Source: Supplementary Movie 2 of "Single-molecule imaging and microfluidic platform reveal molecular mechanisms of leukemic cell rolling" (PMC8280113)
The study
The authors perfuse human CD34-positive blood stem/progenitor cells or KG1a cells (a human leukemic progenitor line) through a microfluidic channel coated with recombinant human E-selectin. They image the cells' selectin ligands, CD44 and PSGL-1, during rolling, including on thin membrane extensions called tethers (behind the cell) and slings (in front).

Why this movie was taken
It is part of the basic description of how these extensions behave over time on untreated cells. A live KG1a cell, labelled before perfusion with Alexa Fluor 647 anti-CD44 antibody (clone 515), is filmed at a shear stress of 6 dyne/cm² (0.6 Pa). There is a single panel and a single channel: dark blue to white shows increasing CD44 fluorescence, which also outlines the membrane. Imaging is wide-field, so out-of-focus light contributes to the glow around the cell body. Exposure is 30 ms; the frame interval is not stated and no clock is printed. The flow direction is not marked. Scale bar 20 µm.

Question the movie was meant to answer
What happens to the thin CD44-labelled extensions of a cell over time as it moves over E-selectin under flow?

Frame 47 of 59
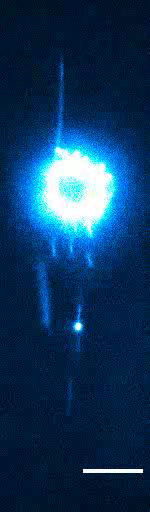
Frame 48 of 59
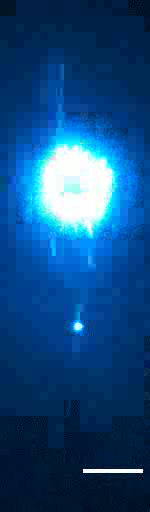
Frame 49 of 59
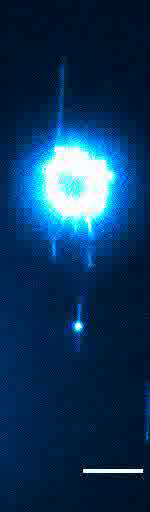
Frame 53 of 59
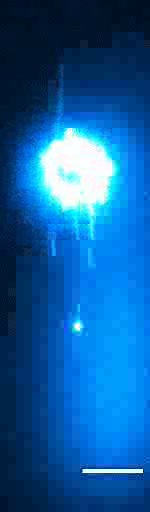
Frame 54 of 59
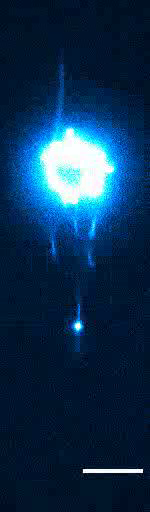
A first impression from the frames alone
The sling's far tip stays at one spot on the surface while the body advances over its length. Frames: the sling tip stays within about 2 µm from frame 44 to 59, while the front of the body comes roughly 15-20 µm closer. The body's pace is uneven, with a fast slip after frame 54. The earlier downstream projection on the same cell drew its tip back about 4 µm, so the movie contains a contrasting case. Knowledge: slings can bind ahead of rolling neutrophils, so the idea is not new. Inference: a free sling would have to be reabsorbed at exactly the body's changing speed, so a bound tip is the simpler reading. The recycled tether would then become a pre-laid anchor that the cell rolls over and could reuse as a rear tether.

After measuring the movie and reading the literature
Sling tip holds along flow, drifts sideways
In one cell, a broken membrane tether that flipped to the front kept its far end at nearly the same distance downstream for about half a second while the cell advanced 15-19 µm, but the end also shifted sideways, so it was not fixed to a single spot throughout and attachment is not shown.

Not testable here: whether the sling touches the surface, and what its base does once hidden under the cell. No side view, TIRF, flow reversal or E-selectin-free movie is available. The claim rests on one sling of one cell.

A tether behind this rolling cell breaks, flips forward and becomes a sling. The first reader proposed that its tip then stays stuck while the cell rolls over it.

Along the flow the tip does hold. In frames 43-59 its position has an SD of 0.55 µm and a range of 1.8 µm while the body front advances about 15 µm and its centre 18.5 µm, including an abrupt slip in frames 54-57 that the tip does not follow. At 30 ms per frame this is half a second. Frames 50-51 are copies at the tip, but most frames carry new pixels.

Across the flow it does not stay at one spot. The distal sling drifts 1.6 µm in frames 43-48 and jumps 1.7 µm in the last frame, whereas the bound spot behind the cell hardly moves sideways. The sling follows the body's sideways shift (r = 0.88, n=7). Against my reading, the base bead tracks the sling sideways for only four frames and then parts from it. Also against it, the one long-held sling I checked in Movie 1 drifts about 2 µm sideways while its tip stays level in 15 of 15 samples, so sideways drift does not by itself exclude a landed sling.

Nor does a still tip require a bond. A point under a cell rolling without slip is almost still, so a constant-length sling rooted there has a still tip at any body speed. The visible base lags the centre in frames 43-49; later this is inference. Tips in Movies 3 and 6 draw back instead, so holding occurs in 1 of 3 testable other movies. I put a free, rolled-over sling at about 0.5 and distal binding in frames 48-58 at about 0.35.

The biology is in print. Marki and colleagues saw neutrophil slings hang, swing sideways with the neck, then attach ahead; a review describes them bearing load again. The source describes persistent and retracting slings, follows sling tips in Supp Fig 18, and draws a sling lying on E-selectin in its model. Fig 3c stops before the hold.

Verdict: the hold along flow is real, the fixed spot is not, the anchor is undecided and its general idea is known.

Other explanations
1) Distal sling bound to E-selectin from about frame 48 to 58: about 0.35. For: y and x both steady (x 60-62) through the slip; Movie 1 has a sling held for over 100 frames; the authors' model draws a sling lying on E-selectin ahead of the cell; slings are known to land. Against: sling broadens in 49-57; sideways jump at frame 59. Binding at one spot from frame 44 is contradicted by the drift in 43-48. A landed sling that slides or re-bonds sideways is not excluded.
2) Retraction that happens to match body advance: about 0.1. Slings do retract (Movie 3, Supp Fig 16), and the early sling here drew back; but the tip does not follow the change of body speed.
3) Codec freezing or halo fixing the apparent tip: about 0.05. Two frames are copies; halo lowers precision in 56-59; most tip regions are refreshed.

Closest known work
Nearest opened: PMC4928115 (Marki 2016, results and discussion read): neutrophils on P-selectin at 10 dyne/cm²; tethers become slings, hang along streamlines, swing sideways with the neck, and attach in front as the cell turns. Same process; different cell, selectin and stress. PMC8230032 (review, keyword passages opened): slings reattach to the substrate and become load-bearing again, which is the proposed pre-laid anchor. PMC8280113 (source, opened): persistent and retracting slings of KG1a cells. Sundd 2012 is cited by these but could not be opened. What is left as new: only a tip-position measurement for one KG1a sling on E-selectin.

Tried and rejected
Sideways drift as a clean test of a free tip: weakened, because Movie 1's long-held sling also drifts about 2 µm. Sideways coupling of bead and sling: holds over 4 frames, fails over 7. Bead tracking after frame 49: merges with the body. A bead at the rear left in frames 56-59 could be the old base, but identity was not established and it lies further from the tip. Saturated-pixel body outline undercounts in 56-59; red threshold used. The rear spot saturates, so its width is no focus reference. The automatic dwell tracker listed nothing in Movie 6 and its null is not counted; other Movie 1 windows it listed include edge and halo cases and were not verified. Stage drift in Movie 1 was not measured.

